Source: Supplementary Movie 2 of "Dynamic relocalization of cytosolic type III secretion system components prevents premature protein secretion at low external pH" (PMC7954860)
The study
The authors expose the gut pathogen Yersinia enterocolitica to media of different pH, as it would meet on its way through the stomach and intestine, and test survival, surface binding, protein secretion and the location of secretion system components.

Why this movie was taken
It is part of the tests of how bacteria bind to surfaces at different pH. Live Y. enterocolitica were added at pH 4 to a flow cell and attached to its glass cover slip; the buffer was exchanged from pH 4 to pH 7 during the experiment. Single panel, time-lapse phase contrast (grey), with no fluorescent marker shown. The exact strain is not stated for this movie. The label at top left gives the pH (pH4 in the first frame, pH7 in the last); the clock at top right runs from 00:00 to 10:00 (min:s). One picture every 10 s for 10 min, 61 frames. Scale bar 2 µm.

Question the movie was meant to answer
How do bacteria placed on glass at pH 4 behave on the surface over time, including when the buffer is changed to pH 7?

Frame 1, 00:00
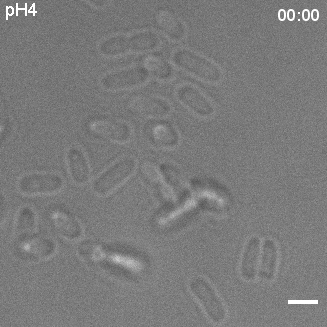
The system is a small population of *Yersinia enterocolitica*, a rod-shaped Gram-negative gut pathogen, settled on glass at about the acidity of a fed stomach. In other work, this species holds host surfaces with outer-membrane adhesins such as YadA and invasin, and that grip lets its needle-like type III secretion system reach a host cell and inject effector proteins. Clean glass carries no host receptor, so attachment here probably rests on nonspecific contact through adhesins, lipopolysaccharide and surface charge, which acid can alter by protonating acidic groups. The experiment asks how the bacteria behave on the surface at pH 4, and whether neutral buffer changes it.

At pH 4, some twenty intact rods, mostly 2–3 µm long, are at the glass. Many lie flat, with dark bodies and thin, sharp outlines. Others show one bright end, so they are probably tilted and held near one pole, while a few bright rods in the central cluster and below it sit out of focus, probably above the glass and perhaps held by neighbours. One rod near the top is pinched at its middle, consistent with late division before or during acid exposure. Attachment therefore looks varied, but one frame cannot show how firm it is or whether the cells are metabolically active.

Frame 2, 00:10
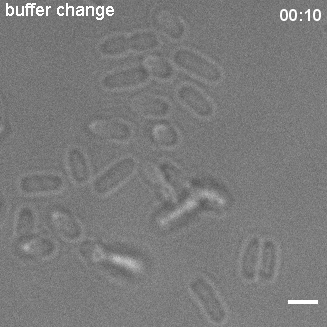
The bacteria keep their hold as the buffer exchange begins. Every rod seen 10 s earlier is still in place at nearly the same angle, including the side-by-side pair, the pinched rod and the out-of-focus rods that looked most loosely held. The tilted cells keep their bright ends too, with no change in sharpness beyond image noise, so no rocking about an attached pole is detectable.

The label marks the exchange itself, so the pH at the cells may still be near 4, and the flow they feel is unknown. If neutral buffer has arrived, the cell surface and periplasm should sense it first: in *E. coli*, the periplasm equilibrates rapidly with the medium while the cytoplasm holds its own pH over the milder range tested (PMC4694651). Acidic surface groups would then lose protons, possibly changing adhesion, but no cell has yet visibly let go or started moving.

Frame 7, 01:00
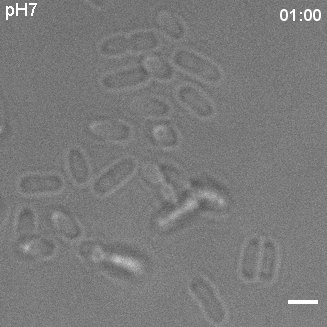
The bacteria hold on through the whole buffer exchange and into the labelled pH 7 period, which begins at 00:50. Every rod within view keeps its place and angle, including the side-by-side pair and the tilted or raised cells that looked most easily lost. Bonds made in acid therefore do not let go at once when the buffer is neutralised. Several contacts per cell, perhaps adhesins plus short-range attraction to glass, could hold even as surface groups lose protons, but 10–20 s is too short to exclude slower weakening.

Part of another object at the top edge, probably a bacterium, was there before the exchange, when the movie was still labelled pH 4, and it too stays put. So far no cell has arrived from suspension.

No rod visibly swells, lyses or finishes dividing, and the tilted cells show no change in sharpness that would suggest loosening. Molecular responses inside the cells would be invisible in phase contrast.

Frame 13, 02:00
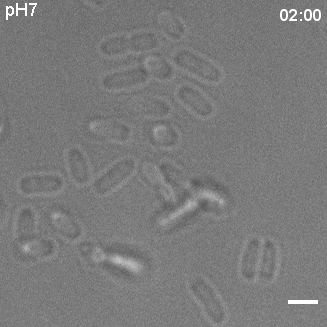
The bacteria stay attached through their first full minute at labelled pH 7: none of the rods in view leaves, glides or visibly turns to a new angle. Even the raised rods in the central cluster and the side-by-side pair keep their places. This extends the earlier result from seconds to about 70 s, so contacts made in acid do not depend on continued acidity over this time. Surface groups have probably re-equilibrated with the buffer by now, leaving adhesins or other close-range contacts to hold the cells, though the movie cannot tell these apart.

The tilted cells hold the same tilt as far as their contrast can show, which fits a held pole that neither rocks nor releases. The partial object at the top edge also remains near the same spot, so if it is a bacterium it is probably attached. No rod visibly lyses or separates into daughters, and the pinched rod stays joined, which is unsurprising over one minute.

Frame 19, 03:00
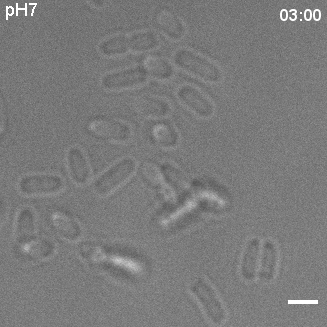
The bacteria remain fixed to the glass after more than two minutes at labelled pH 7. No rod detaches or slides, and the raised cells of the central cluster keep their places, so neutral buffer still shows no sign of weakening the contacts made in acid. The one hint of movement is in the bright raised rod below the cluster: its free end has crept about 0.05 µm sideways, away from the cluster, while its held end stays put. That is far too small to mean release, but it suggests this end is less well supported than the others.

The steady angles add one point: cells held by a rotating flagellum would be expected to point in different directions from picture to picture, and none does. In other work, *Y. enterocolitica* suppresses flagellar motility at 37 °C (PMC12466685), but the temperature here is not given, so the cells may lack active flagella or may simply be gripped too firmly to turn. No new bacterium settles on the open glass, though few may be left in suspension. Any recovery of cytoplasmic pH or secretion would be invisible here.

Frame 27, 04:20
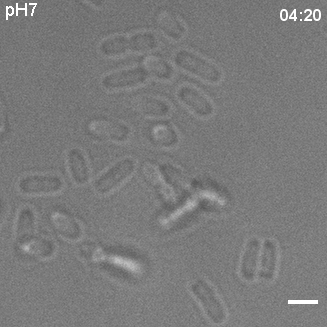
The bacteria stay anchored for three and a half minutes after the label changed to pH 7, with no release or sliding. The side-by-side pair keeps its spacing, and the raised rods in the central cluster keep their angles to one another. The bright rod below the cluster continues its slow swing: its free end is now nearly 0.1 µm from where it began, a turn of about two degrees, around a held end that has not moved clearly. This cell's contact therefore probably yields slightly without letting go.

Unchanged contacts in flat, tilted and most raised cells suggest that acid-made attachment is not just a brief charge effect that neutral buffer reverses. Adhesins or several short-range contacts per cell probably hold them, but without a known flow force the movie cannot measure bond strength.

The pinched rod is still joined and the flat rods have not lengthened by more than about 1%. Doubling every hour would have added about 4% in this time at pH 7, so the cells are either not growing or growing more slowly than that.

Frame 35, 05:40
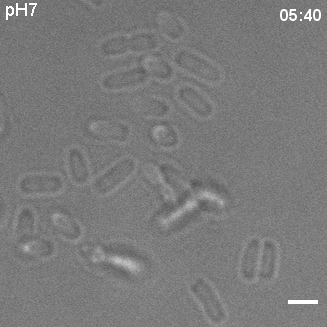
The bacteria stay held to the glass nearly five minutes after the label changed to pH 7, and again no rod leaves or slides. The tilted cells add a point: they keep one bright, raised end and do not settle flat, so neutral buffer has neither loosened the contacts made in acid nor visibly spread them along the cell body. The grip was probably set when each cell first touched the glass, with adhesins or other short-range contacts fixing whichever part landed. The raised rods of the central cluster also keep their angles, probably because they are bound to neighbours or to the glass at one end. The bright rod below them has stopped swinging outward and may be starting back, which argues against steady peeling.

The flat rods keep their outlines and contrast, so none has visibly lysed, although intact shape does not prove that a cell is alive. If periplasmic pH has recovered and secretion is becoming possible again, these cells are still in place for it, but phase contrast cannot show either.

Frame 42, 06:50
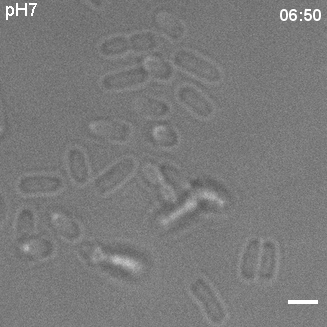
The bacteria remain anchored six minutes after the label changed to pH 7, and again no rod leaves or slides. The bright raised rod below the central cluster has swung back to about its starting angle.

The near-stillness says something about the grip. A free rod of this size near glass should diffuse a micrometre or more in the 10 s between pictures, and a rod on one flexible tether should swing widely about its anchor. Neither happens. Most rods stay within about 0.05 µm, and even the swinging rod moves its free end by less than 0.1 µm, slowly and smoothly over minutes. Each cell is therefore probably fixed by several contacts, or by one broad, stiff contact patch, so losing a few bonds as surface groups give up protons need not free it. For the raised rods, neighbouring cells may supply some of these contacts. Slow flow changes or slight give in the contact could bend such a hinge, but the movie cannot tell which.

The pinched rod stays joined and no cell visibly lyses, but viability and secretion remain untested by these images.

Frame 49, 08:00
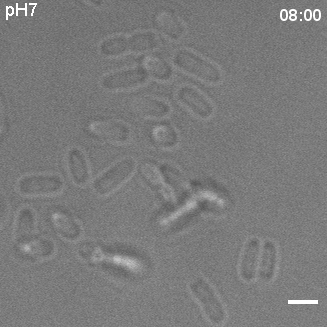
The bacteria stay anchored seven minutes after the label changed to pH 7. No rod leaves or slides, including the side-by-side pair and the bright, raised rods in the central cluster. The raised rod below the cluster has swung slightly past its starting angle, so its free end now lies nearer the cluster, by about 0.04 µm, and its held end is still fixed.

The lack of loss now sets a rough limit on release. About twenty cells watched for seven minutes give some 140 cell-minutes without a detachment, so under these conditions the rate is probably below about 2% of cells per minute. Slower weakening remains possible. With less than a minute of pH 4 recorded first, the movie also cannot show whether neutral buffer changed a very low rate.

This tests keeping a grip, not making one. Acid could still help or hinder first contact, for example by altering surface charge or adhesin shape, but no new cell is seen to land after the exchange to show how readily attachment begins at pH 7.

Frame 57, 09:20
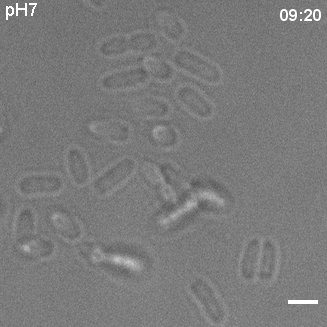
The bacteria stay fixed to the glass about eight and a half minutes after the label changed to pH 7. The side-by-side pair, the tilted cells and the raised rods of the central cluster keep place and angle. Only the raised rod below the cluster keeps turning, its free end now almost 0.1 µm past its start toward the cluster. Its held end has not let go, so the grip made in acid shows no delayed failure.

Persistence matters because type III secretion needs close contact with a host cell. In other *Yersinia* work, low external pH makes cytosolic parts of the secretion machine leave it reversibly and temporarily suppresses secretion (PMC12603124), and in a companion fluorescence movie the component SctQ returns to the machine within a minute or two of neutral buffer. If that happens here, these rods could regain the ability to secrete while still held in place. That link is a guess: phase contrast cannot show the machinery, and glass provides no target cell.

The pinched rod remains joined. Since the start the flat rods have not lengthened by more than about 1%, whereas hourly doubling would have added roughly 10%, so they are growing far more slowly than that, if at all; the buffer may simply lack nutrients.

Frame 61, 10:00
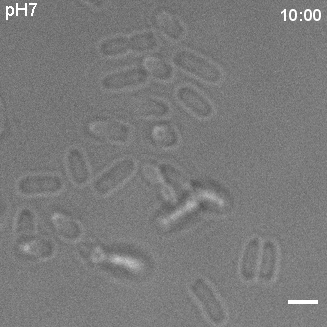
The bacteria end the movie still fixed to the glass, a little over nine minutes after the label changed to pH 7. In these last 40 s no rod within view leaves, slides or turns further. The side-by-side pair keeps its spacing, the tilted cells and the raised rods of the central cluster keep their angles, and the rod below the cluster stays a few degrees from its outermost angle.

Attachment made in acid therefore outlasts the acid. Several short-range contacts per cell, perhaps including adhesins, probably hold through whatever charge change neutral buffer brings. About twenty cells without a loss is still a small sample, so slow release of one or two cells per ten minutes cannot be excluded. Nor can the movie show whether pH 4 helped or hindered the first contact, since it records no attachment at pH 7.

The pinched rod stays joined and no cell visibly lyses. Staying in place could let these bacteria resume secretion near a host surface after acid stress, but survival and secretion need other tests.

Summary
*Yersinia enterocolitica* must survive stomach acid, then hold host cells closely enough for type III secretion. Known adhesins such as YadA and invasin bind host surfaces (PMC3539135); on this glass, cells probably hold by several nonspecific contacts, perhaps including adhesins.

At 00:00, in pH 4, about twenty rods are already attached: some flat, some tilted with one bright raised end, and a few bright, raised rods beside or above others. They keep their places through the buffer exchange (labelled at 00:10), the start of pH 7 (00:50) and on to 10:00, nearly all within about 0.05 µm. No rod leaves, lands, slides, lyses or separates into daughters. The one clear movement is a slow swing of the raised rod below the central cluster: its free end shifts by nearly 0.1 µm away from the cluster by about 04:20, then returns past its start by 09:20, a turn of about four degrees around a held end. The flat rods do not lengthen by more than about 1%. The grip made in acid therefore does not depend on continued acid over nine minutes.

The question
The bacteria stay attached when pH 4 is replaced by pH 7, with no detachment and almost no rearrangement. The movie answers this clearly for these cells over about nine minutes: 00:00 shows the starting positions, 02:00 the cells soon after exchange, and 04:20, 08:00 and 10:00 their persistence. In the companion movie of the reverse change, cells attached at pH 7 likewise keep their places after a switch to pH 4, so holding on is not special to acid-made contacts.

It answers the wider question of pH and binding only partly. Recorded pH 4 lasts under a minute, flow force is unknown, and neither movie shows how readily cells make first contact at each pH. With no loss in roughly 180 cell-minutes at pH 7, detachment is probably below 2% per minute. Bond strength, viability and secretion cannot be judged.

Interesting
1. One raised rod swings slowly out and back while its held end and its neighbours stay still. The movement is clear, because it is larger than that of the other tracked rods and confined to the free end; its cause is not. A slightly yielding contact pushed by changing flow is one guess. The outward drift is gradual and reverses minutes after the exchange, which does not look like a direct response to the pH step. Test with measured flow, constant-pH controls and killed cells.

2. Rods sit in groups, some touching or raised on neighbours, leaving open glass to one side. Cells may stick to each other as well as to glass; YadA mediates autoagglutination in other work (PMC3539135). The grouping is clear, but its cause is uncertain, since chance settling could produce it. Compare a *yadA* mutant and cell spacing at both pH values.

3. The pinched rod stays joined throughout, and none of the measured flat rods lengthens, although hourly doubling would have added about 10%. Acid may have paused growth and division, or the buffer may lack nutrients. The lack of lengthening is firm over nine minutes; the cause is a guess. Follow the cells for hours at pH 7 in buffer and in growth medium, with a division-protein reporter and a pH 7-only control.

